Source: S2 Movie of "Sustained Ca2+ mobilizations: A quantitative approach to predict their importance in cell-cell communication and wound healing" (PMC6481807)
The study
The authors film calcium in human corneal limbal epithelial (HCLE) cells after scratch wounds or after adding drugs that activate purinergic receptors (receptors for extracellular nucleotides such as ATP), and use image analysis to ask how neighbouring cells communicate.

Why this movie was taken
It shows a confluent, unwounded HCLE culture given 25 µM UTP, used here as an agonist of the P2Y2 receptor. The cells were preloaded for 30 minutes with Fluo-3AM, a calcium dye (green, brighter when calcium rises). Single panel, confocal microscope, 20x. The caption says images were taken every 3 s for 45 min and play at 25 fps. Many frames in the file are repeats, so real time per file frame is unsure. There is no printed clock; a text label at lower right marks the phase, starting with "Baseline activity". The exact moment of UTP addition is not stated. Scale bar 50 µm.

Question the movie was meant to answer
Does calcium in these cells change after UTP is added and, if so, in which cells, when and for how long?

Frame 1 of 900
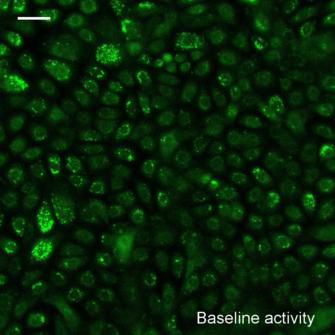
These human corneal limbal epithelial cells form a confluent sheet, like the epithelium that covers the eye's surface and must reseal quickly after injury. In such cells, resting cytosolic calcium is kept low, near 100 nM, by pumps that push it into the endoplasmic reticulum (ER) or out of the cell. Damaged cells release nucleotides that alert their neighbours. UTP imitates that signal without a wound: P2Y2 is known to act through Gq and phospholipase C to make IP3, which opens ER calcium channels, and emptied stores can then draw calcium in from outside. The experiment asks which cells respond, whether together or in turn, and whether they fire again through local communication.

The sheet now appears to be at rest. Most cells hold dim Fluo-3, with no bright cluster or wavefront to suggest a shared calcium rise. A scattered minority is brighter, including several unusually large cells, perhaps more differentiated ones. Much of their signal is grainy or ringed around the nucleus, which probably reflects dye trapped in organelles or uneven loading rather than high cytosolic calcium. A few evenly bright cells could be spontaneously active, but one frame cannot show that; each cell's change from its own baseline will.

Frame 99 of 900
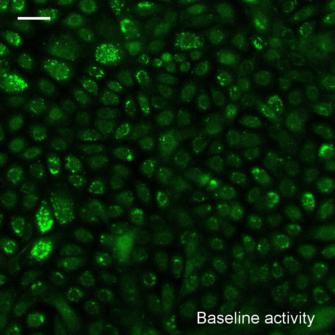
The sheet stays at rest: most cells keep the same dim Fluo-3 signal, so calcium release and entry are probably still balanced by pumping, with no shared rise or travelling wave. This steadiness gives each cell its own baseline against which to judge the drug.

The brightest large cells hold both their brightness and their grainy pattern. That supports trapped or uneven dye over calcium spikes, which would rise and decay. The evenly bright cells also change little, which weakens the idea that they are spontaneously active.

One cell at the edge of the field, beside a large bright cell, does fire, and more than once: it brightens around frames 15, 37 and 83, each time a little more strongly, and fades within a few frames, while its visible neighbours stay unchanged. These are probably spontaneous calcium transients, perhaps small IP3-driven releases or responses to a trace of nucleotide, and their return shows that a resting cell can refill and fire again without added drug. The resting sheet did not visibly relay them, although cells outside the field cannot be checked.

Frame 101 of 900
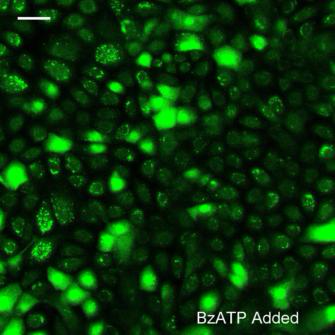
Agonist has now driven a strong calcium rise in a scattered minority of cells. About 40 of some 240 cells go from dim to near-saturated Fluo-3 between frames 99 and 101, while most of the sheet stays at baseline. Responders appear all over the field at once, with no advancing front, as expected if bath-applied drug reaches each cell directly rather than by relay. Calcium fills whole cells, apparently including the nucleus. Some responders form touching groups of two to four, which could reflect shared sensitivity or fast local coupling.

The on-screen label now reads "BzATP Added", which conflicts with the caption's UTP. The companion movie captioned BzATP carries the opposite label, "UTP Added", so the two captions have probably been exchanged and the drug here is more likely BzATP, though the pixels cannot prove it. BzATP is best known for opening P2X7, an ATP-gated channel; in these HCLE cells its calcium rise nearly vanishes without external calcium (PMC3232242), which points to entry rather than P2Y2-driven store release. A mosaic could then mean uneven receptor expression.

Most grainy large cells do not respond, consistent with trapped dye and perhaps low receptor sensitivity.

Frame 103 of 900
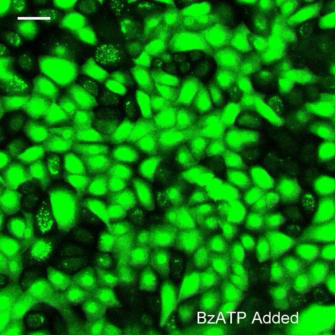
The calcium rise has spread from the first responders to most of the sheet: about 70% of cells have now crossed. Dim cells on every side are near-saturated, and some of the early cells stay high while a few look slightly dimmer. The earlier mosaic therefore mainly showed differences in delay, not a fixed responding minority. With many scattered starting points and no gradient across the field, direct action of the bathed drug remains the simplest reading. Neighbouring cells do start slightly closer together in time than chance would give, so short-range relay or shared sensitivity may add to it.

Such a fast, near-global rise does not identify the receptor: P2X7 entry and IP3-driven release through P2Y2 could both fill cells this way. The sheet labelled UTP in the companion movie is recruited more abruptly, about two-thirds of its responding area in the first step against a seventh here, so this staggered start fits a different drug.

Some cells stay dark, singly or in small patches, even beside saturated neighbours, so neighbours' calcium does not automatically recruit them. They may lack receptor, have little releasable calcium or simply be later. Several grainy cells remain unchanged, but at least two large ones now fill with signal, so graininess does not predict unresponsiveness.

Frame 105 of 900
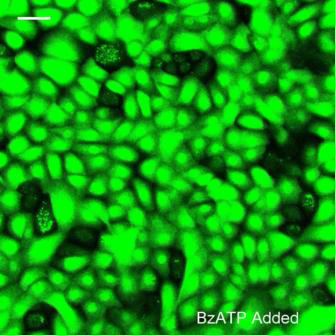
The calcium rise is now nearly sheet-wide, because most cells that were still dark have joined while the earlier responders remain high: about nine cells in ten have crossed. The late cells fill in within about one frame step, scattered singly and in small patches rather than along a moving front. Each cell seems to switch on abruptly after its own delay, as expected if calcium entry or IP3 must first build up to the threshold for regenerative ER release. Some late cells touch active neighbours, so local relay remains possible.

Several grainy cells now fill evenly, their granules hidden by the cytosolic signal, and more large cells join. This corrects the frame 101 suggestion of low sensitivity: many were simply late.

A small minority still stays dark, including a cluster of small rounded cells and a few grainy ones, although saturated cells surround them. They may lack receptor or releasable calcium, or hold too little cytosolic dye to report a rise. With most responders near saturation, their peaks and any early decline cannot be judged.

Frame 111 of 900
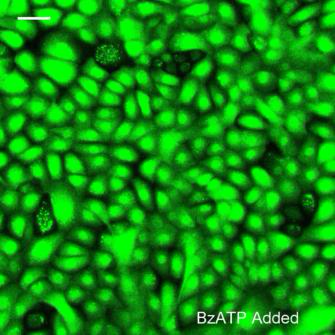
The calcium response is passing from recruitment to early recovery. The last stragglers are still switching on: a cell beside the rounded cluster, a pair beside a large responder, patches toward the field's edge, and isolated cells already surrounded by responders. They fill abruptly and not in a sequence that follows one neighbour to the next, which again suggests individual delays. Most of the cells that were dark at frame 105 were therefore late, not lacking receptor as I suggested.

Meanwhile many earlier responders begin to dim, well above their resting level. Their outer cytoplasm fades while a bright centre, probably the nucleus, remains, and dark borders reappear between cells. Calcium removal by ER and plasma-membrane pumps is probably starting to outpace release, though thicker cell centres and nuclear dye may exaggerate the contrast. Some large cells still look saturated, so their decline could be hidden.

Most small rounded cells and a few grainy cells remain unresponsive, perhaps damaged, or with little usable cytosolic dye.

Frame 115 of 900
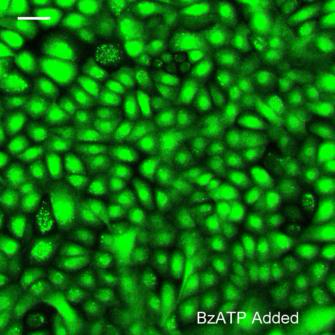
Recovery now dominates: across the sheet, calcium is being cleared faster than it enters the cytosol. Most responders dim gradually from their edges inward, leaving bright centres and wider dark borders, but remain above rest. The slow fall after an abrupt rise suggests that entry or release shuts down while pumps steadily move calcium into the ER and out of the cell. Bright centres are probably nuclei, which lack pumps inside and lose calcium only by diffusion, though cell thickness may contribute.

Several large cells show their granules again as the cytosolic signal falls, supporting organelle-trapped dye that the response had hidden.

A few cells still fire late, including one at the left edge and one beside the rounded cluster. The latter lay in the dark area I had treated as unresponsive. They fill while neighbours decline, so each cell appears to keep its own timing. The decline comes with drug presumably still present. Receptor desensitization is the usual reading for P2Y2, but repeated BzATP does not desensitize HCLE cells (PMC3232242), so if BzATP was the drug, falling drive by another route, such as drug breakdown, emptied stores or calcium-dependent channel closure, is a better guess.

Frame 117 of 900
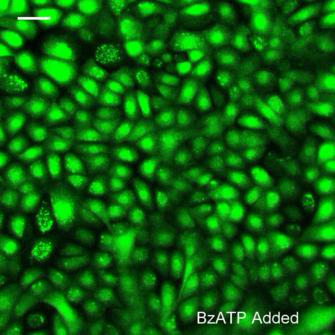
Calcium clearance continues across the sheet, but each cell recovers at its own pace. Many cells dim a little further, while a few drop sharply: a narrow cell below the rounded cluster falls almost to background, and two large cells near the left side lose their even cytosolic signal, so their granules stand out again. Other large cells, including a touching pair, still look saturated. Such differences probably reflect how much calcium each cell released, how long its IP3 or calcium entry lasts, and how fast its pumps work.

One small rounded cell in the cluster now fires, going from dark to near-saturated in a single step. It therefore had usable dye and mobilizable calcium, which corrects my suggestion of damage or poor dye for this cell. It lies close to the neighbour that fired late just before, so short-range relay is possible, but the rest of the cluster stays dim, and an individual delay explains it equally well.

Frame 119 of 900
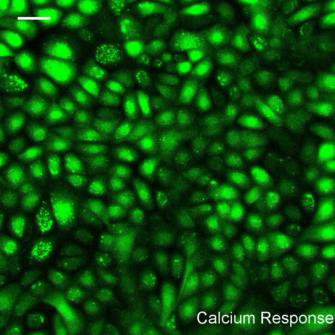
Calcium clearance now advances unevenly, with a large share of the sheet falling well towards rest while other cells barely change. The big triangular cell below the centre, which looked saturated, loses much of its signal, and so does the large cell behind the label. The touching large pair and the late-firing cells beside the rounded cluster remain near-saturated. Late starters would be expected to stay high longer, but the pair's persistence probably reflects slower removal, longer release or entry, or more dye.

Several ordinary-sized cells, not just large ones, now show granules around a fading interior, so organelle-trapped dye is probably common and was masked by cytosolic calcium. Darker patches form in the lower centre and upper right, but high and low cells still mix within them, favouring individual recovery over a coordinated switch-off.

I see no clear new firing, so recruitment appears nearly finished. The label now reads "Calcium Response", which does not settle the drug's identity.

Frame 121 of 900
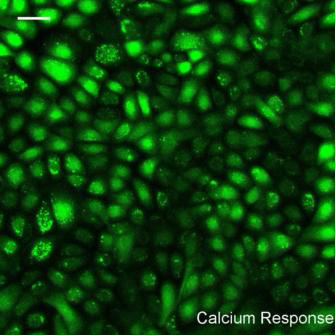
Calcium clearance continues cell by cell, with no clear new firing. Several cells in the left half of the sheet drop sharply while adjacent cells fade only a little, so each cell still seems to follow its own balance of release, entry and pumping. The large touching pair at upper left now separates: the upper cell dims clearly while its partner stays near-saturated. I had treated their persistence as shared, but contact evidently does not keep their calcium levels matched. One late-firing cell beside the rounded cluster also dims, while two neighbours remain high.

In some of the fastest-recovering cells, the bright centre has darkened, leaving granules around it. This supports the view that the centre was nuclear signal, falling as calcium diffuses out to the pumps, while the granules are dye held in organelles outside the nucleus. Granules that persist after the even signal falls should therefore not be read as a continuing cytosolic response.

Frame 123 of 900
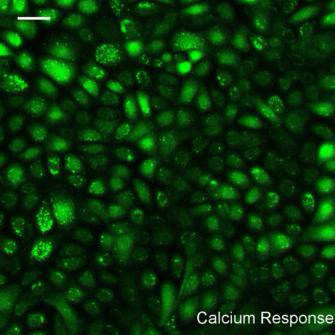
Calcium clearance is now reaching cells that had held out longest, while ordinary-sized cells settle towards rest. The large upper-left cell that stayed near-saturated when its partner dimmed now loses signal at its margin, where granules emerge. Its partner falls further, so the two follow similar declines, offset in time. The lag could mean more calcium to remove or longer release or entry, but saturation probably hid the start of its decline.

Several small cells below this pair fade almost into the background, and one cell beside the rounded cluster drops sharply while two bright neighbours there remain high. Some cells at the right edge also stay bright, perhaps from sustained calcium entry or slower pumping.

Grainy cells that had already lost their even signal barely change, including the large round one near the pair. This argues against bleaching or focus drift and supports a true fall in cytosolic calcium. I see no clear new firing or second rise.

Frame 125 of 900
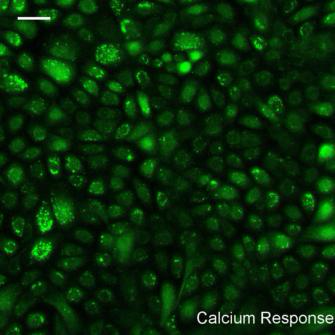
Calcium clearance has entered its tail: the brightest remaining cells lose the most signal, while cells already near rest barely change. This is expected if pumps work hardest when calcium is high and slow as it nears resting level. Fluo-3 also hides early decline, because its signal falls steeply only once calcium drops out of the saturating range.

The large upper-left holdout now shows granules across much of its body, and its partner fades close to the surrounding sheet, so the holdout seems to be following the same decline later. Bright cells at the left edge also drop. In an elongated side-by-side pair, one cell darkens inside while the other stays brighter, again suggesting individual recovery.

The two late-firing cells at the rounded cluster and several cells at the right edge remain bright. For the cluster pair, which started 12 to 16 frames after the first responders, the late start explains much of this; at the right edge, prolonged release, entry or slower pumping is more likely. Granular cells stay steady, and I see no clear new firing or second rise.

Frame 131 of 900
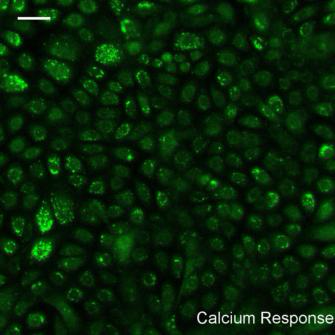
Calcium clearance is nearly complete, as the last strong responders return towards the dim level of the sheet. Two small bright cells in the rounded cluster fall in turn, the upper first and the lower soon after, in the order in which they fired. Their steep decline argues against weak pumping; a late start better explains why they stayed bright. The right-edge cells also lose much of their even signal, so any sustained calcium entry there is ending. The large upper-left holdout is now mostly granular, and the bright cell of the elongated pair darkens inside like its partner.

A typical cell has spent about 18 frames above a quarter of its own peak, roughly 54 s at 3 s per frame, and late starters did not systematically recover later than early ones. That suggests the drive faded across the sheet together, rather than each cell running a fixed programme from its own start.

The large round grainy cell holds its signal within a few percent throughout, so its stable granules again look like organelle-trapped dye. The sheet shows no collective refiring.

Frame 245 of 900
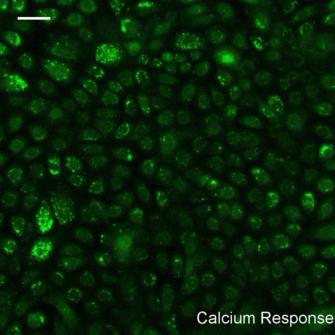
After the shared response is cleared, the sheet rests for nearly 50 frames and then enters a second mode: small, scattered groups refire while most cells stay quiet. One cell to the right of the rounded cluster leads, rising to near-saturation at frame 179. From about frame 193 a lower-left pair, the cell beside the large triangular one, and a right-edge cell followed by the cell above it fill with calcium. The largest group lies in the lower right of centre: one cell starts at frame 211, and seven more touching cells follow over the next 12 frames. The first cell then fires again at 237 and is now fading. About 28 of 240 cells take part.

The return to baseline shows that these are transients, so stores or entry pathways have recovered. In the largest group calcium passes from cell to cell at roughly 1.7 µm/s if each frame is 3 s. This slow, stepwise recruitment is what relay by released ATP or gap junctions predicts, and the nearly global first response could have masked it. In HCLE cells, P2X7 activation is reported to evoke a cyclic signal that travels through the sheet by pannexin channels rather than gap junctions (PMC8295002), so released ATP is the likelier carrier, though nothing here reports it.

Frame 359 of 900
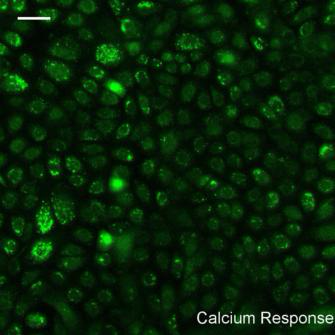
The sheet stays in its second mode: most cells rest while single cells and local groups fire brief calcium transients. The largest burst, below the rounded cluster, starts in one or two cells at frame 275 and spreads to both sides, recruiting about nine neighbours by 285 before all return to baseline. On the left, calcium moves from one flattened cell to its neighbours between 267 and 275. The lower-right group of frame 211 also fires again at 331–341, this time started by a different member. Now only a few isolated cells are strongly lit.

Ordered spread from a starting cell is hard to explain by independent firing and strengthens the case for relay, probably by released ATP or through gap junctions. The right edge agrees: one cell fires at 255, the cell above it at 273 and the next one up at 279.

Some starting cells look like pacemakers. The cell to the right of the rounded cluster has fired at 179, 237, 293 and 351, and the right-edge cell at 197, 255 and 321, so both repeat about every 60 frames, or 3 min. The cell beside the large triangular one also fires twice, the first time followed within about 8 frames by the small cell above it, while the triangular cell barely changes, so contact alone does not guarantee recruitment.

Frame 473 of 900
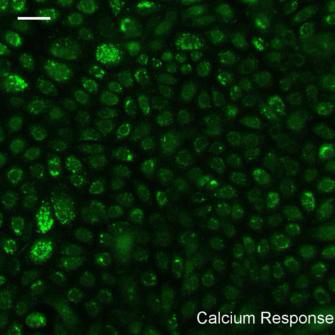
The sheet has gone quiet as its second mode lapses. The isolated cells that were strongly lit have all cleared their calcium, including the repeatedly firing cell beside the large triangular one, which now shows only residual granules. At the start of the interval one lit cell is joined by its neighbour. Around frames 385–405 the repeating right-edge cell fires once more, and as it fades the cell just above it rises to near-saturation, a handover that again fits relay. A couple of weak rises follow elsewhere. From about frame 405 no cell fires: only about six onsets occur in the whole interval, against about thirty in each of the two before.

Two strong spikes just before the silence show that these cells still hold releasable calcium or can admit it, so exhausted stores alone are unlikely to explain the quiet. More probably the drive has fallen below what the leading cells need, through breakdown of the drug or of released ATP by surface nucleotidases, or through temporary receptor or store refractoriness. Once the starting cells stop, their neighbours stay silent too, as relay predicts. The large grainy cells hold steady, as expected for organelle-trapped dye.

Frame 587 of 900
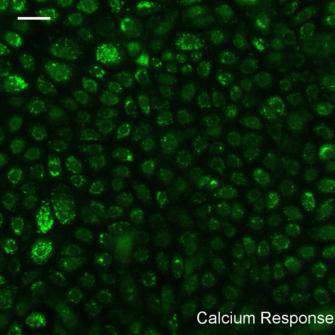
The sheet's second mode has not died out: after about 100 silent frames, or 5 min, cells fire again from frame 513. The two earlier leaders return almost first, the cell to the right of the rounded cluster at 515 and the right-edge cell at 519, each at first alone. Between 529 and 547 pairs fire in the upper left, lower right and on the left, where calcium again passes from one flattened cell to the neighbour it reached before. At the right edge the cell above the leader then fires first, at 559, and calcium moves down and inwards through four more cells by 577. The leader joins it this time, although in its own firing at 519 it recruited no one, so relay probably depends on how close the receiving cell is to threshold.

Around this second firing, the cell beside the large triangular one fires and is followed by the small cell above it, and other groups light up to the right of centre and beside the rounded cluster. These sites are far apart with quiet cells between them, so no single wave joins them. Nearly all have since recovered, and now one small cell of the rounded cluster, beside the large round grainy cell, is lit alone.

This renewed activity weakens my idea of a steadily fading drive. Stores still refill, and residual agonist or locally released ATP may keep some cells near threshold.

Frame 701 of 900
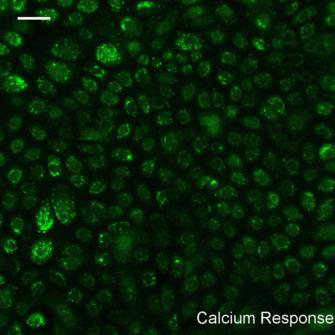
The sheet's second mode is now much more active, with about 63 firings in 58 cells against 20 in the interval before. A small central group fires first, then about five cells of the familiar lower-right group. From frame 653 calcium runs through the upper centre: the cell to the right of the rounded cluster starts, two neighbours follow within 4 frames, and the large grainy cell at the top fires at 659. The cells below the cluster light in ordered steps until about 671. At the right edge two touching cells start at 665, and the calcium moves down and inwards through about ten cells by 679, the largest group so far. A shorter chain of four cells right of centre fires in order between 681 and 697, leaving one faintly raised cell beyond its leading end.

These are short travelling waves, advancing from cell to cell at roughly 1.5–3 µm/s if each frame is 3 s, and each dies within a few cell rows, probably because the cells ahead are refractory or below threshold. That is slow enough for regenerative ATP release or for messengers passing through junctions.

The firing of the grainy cell corrects my impression that grainy cells only hold steady after the first response: trapped dye can coexist with working calcium release and clearance. Near the large triangular cell, the small upper neighbour now fires before the repeatedly firing cell, the reverse of the earlier order, so the route is not fixed.

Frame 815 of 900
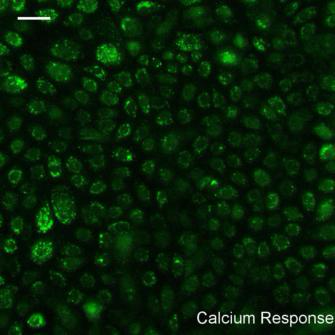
The second mode now reaches its peak: about 87 firings in 73 cells, most of them after frame 749. At first only a few cells fire, in the lower right and on the left, where one cell is followed by its neighbour about 6 frames later. Then waves start in several places within a minute or two. At the right edge the leading cell fires and three touching cells follow. In the centre, calcium starts at about 759 and spreads through some fifteen cells, and the firing then continues leftwards in small steps to the field's edge by about 795, some 180 µm away. To the right of the rounded cluster the usual leader fires at 767, and five or six cells around it follow by 771. The large grainy cell at the top, all eight cells of the lower-right group, a six-cell group in the upper centre and the right edge again follow in turn.

Firing order is clear in these groups and runs from neighbour to neighbour, so relay, probably by released ATP, explains them better than shared timing. Quiet gaps still separate most groups, so there are several short waves rather than one. The dim rises left at the end are mostly full spikes already fading, with a fresh one in the leader by the rounded cluster.

Repeated firing shows that stores or entry pathways keep recovering. Such activity far exceeds the single repeating edge cell of the baseline, suggesting a lasting drug effect, though the baseline was shorter and there is no vehicle control.

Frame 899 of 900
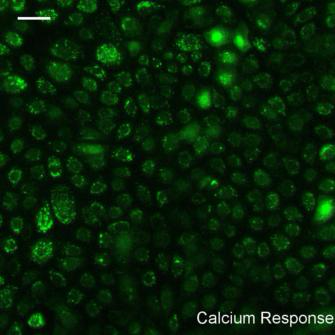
The second mode is still running as the movie ends, with about 44 firings in 39 cells in this shorter interval. At the right edge the leading cell fires at 843, the cell above it at 849 and the next one up at 857, a small wave travelling upwards. A second one starts lower down at 885, passes through the leader at 887 and reaches the cell above by 897. The lower-right group fires once more between them, again cell by cell.

The movie closes with a curved chain of about five lit cells beside and below the rounded cluster. It comes from two neighbouring starts at frame 893. The usual leader there fires, and its neighbours above and below follow by 895–899, while a cell lower down passes calcium upwards and is already fading. One weak cell below is just starting, so the graded levels show calcium moving outwards from each start. The leader last fired only at 813, so recovery takes it about 80 frames or less.

The drug thus evokes a nearly sheet-wide rise, then local travelling refiring that lasts to the end. A cyclic signal that travels between cells is what has been described for P2X7 activation in these cells (PMC8295002), which agrees with the on-screen BzATP label, although the movie itself cannot prove which drug was added.

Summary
Extracellular nucleotides act as alarm signals for corneal epithelium. Through P2Y2 they are known to trigger IP3-driven calcium release from the ER, while P2X7 admits calcium from outside. This resting sheet kept calcium low through frame 99, with only one edge cell firing, three times. Scattered cells fired between frames 99 and 101, about nine in ten had joined by 105, and the last stragglers by 117, each after its own delay and without a travelling front. Clearance began around 109–111 and was nearly complete by 131, probably through ER and plasma-membrane pumps. From frame 179 until 899 a second mode followed: starting cells refired and calcium spread from them through small groups of neighbours. It paused from about 405 to 513, then became stronger, peaking around 750–810. The 900 file frames match 45 min at 3 s each, so recruitment took under a minute, each cell's main response typically about 54 s, and the second mode about 36 min.

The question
Calcium clearly changes. Nearly every cell (about 233 of 240) shows a large rise beginning between frames 99 and 101 and mostly cleared by 125–131. A few grainy and rounded cells show no clear rise, and two cells at the rounded cluster fire late, at 113 and 117. Then about 102 of 240 cells refire at least once, with no end reached. The drug is probably BzATP, not the caption's UTP: the on-screen label says BzATP, and the companion movie captioned BzATP is labelled UTP. That companion sheet rises more abruptly and takes until about frame 400 to fall to a tenth of its peak rise, against about 125 here. P2X7 activation in these cells is reported to give a cyclic, travelling signal (PMC8295002). An exact delay is limited by the unstated addition time and by dye saturation, and there is no vehicle control.

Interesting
1. Late refiring travels. About 73% of refirings have a near neighbour firing within 12 frames, against 36% when cell positions are shuffled, and groups fire in spatial order at roughly 1.5–3 µm/s. Two cells act like pacemakers, firing 12 and 10 times, mostly 44–66 frames (2–3 min) apart. I am confident in the relay, less so in its carrier; released ATP through pannexin is likely. Compare apyrase, a pannexin blocker and gap-junction blockers, and ablate a pacemaker cell.

2. Small rounded cells stay dark at frame 111 beside saturated neighbours, yet one fires at 117 and a cell beside it at 113, while others never respond. Their delay is clear; its cause is not. They may have fewer receptors, a higher threshold or poor drug access. Stain for receptors and differentiation or death markers, and uncage IP3 in single cells.

3. All refiring stops for about 5 min (frames 405–513) and then returns stronger, in 58–73 cells per interval against 28 before. Simple drug decay would not do this. Slow recovery of stores or receptors, build-up of released ATP, or an unseen disturbance are guesses. Repeat with longer recordings, flow to wash out released ATP, and a vehicle control.

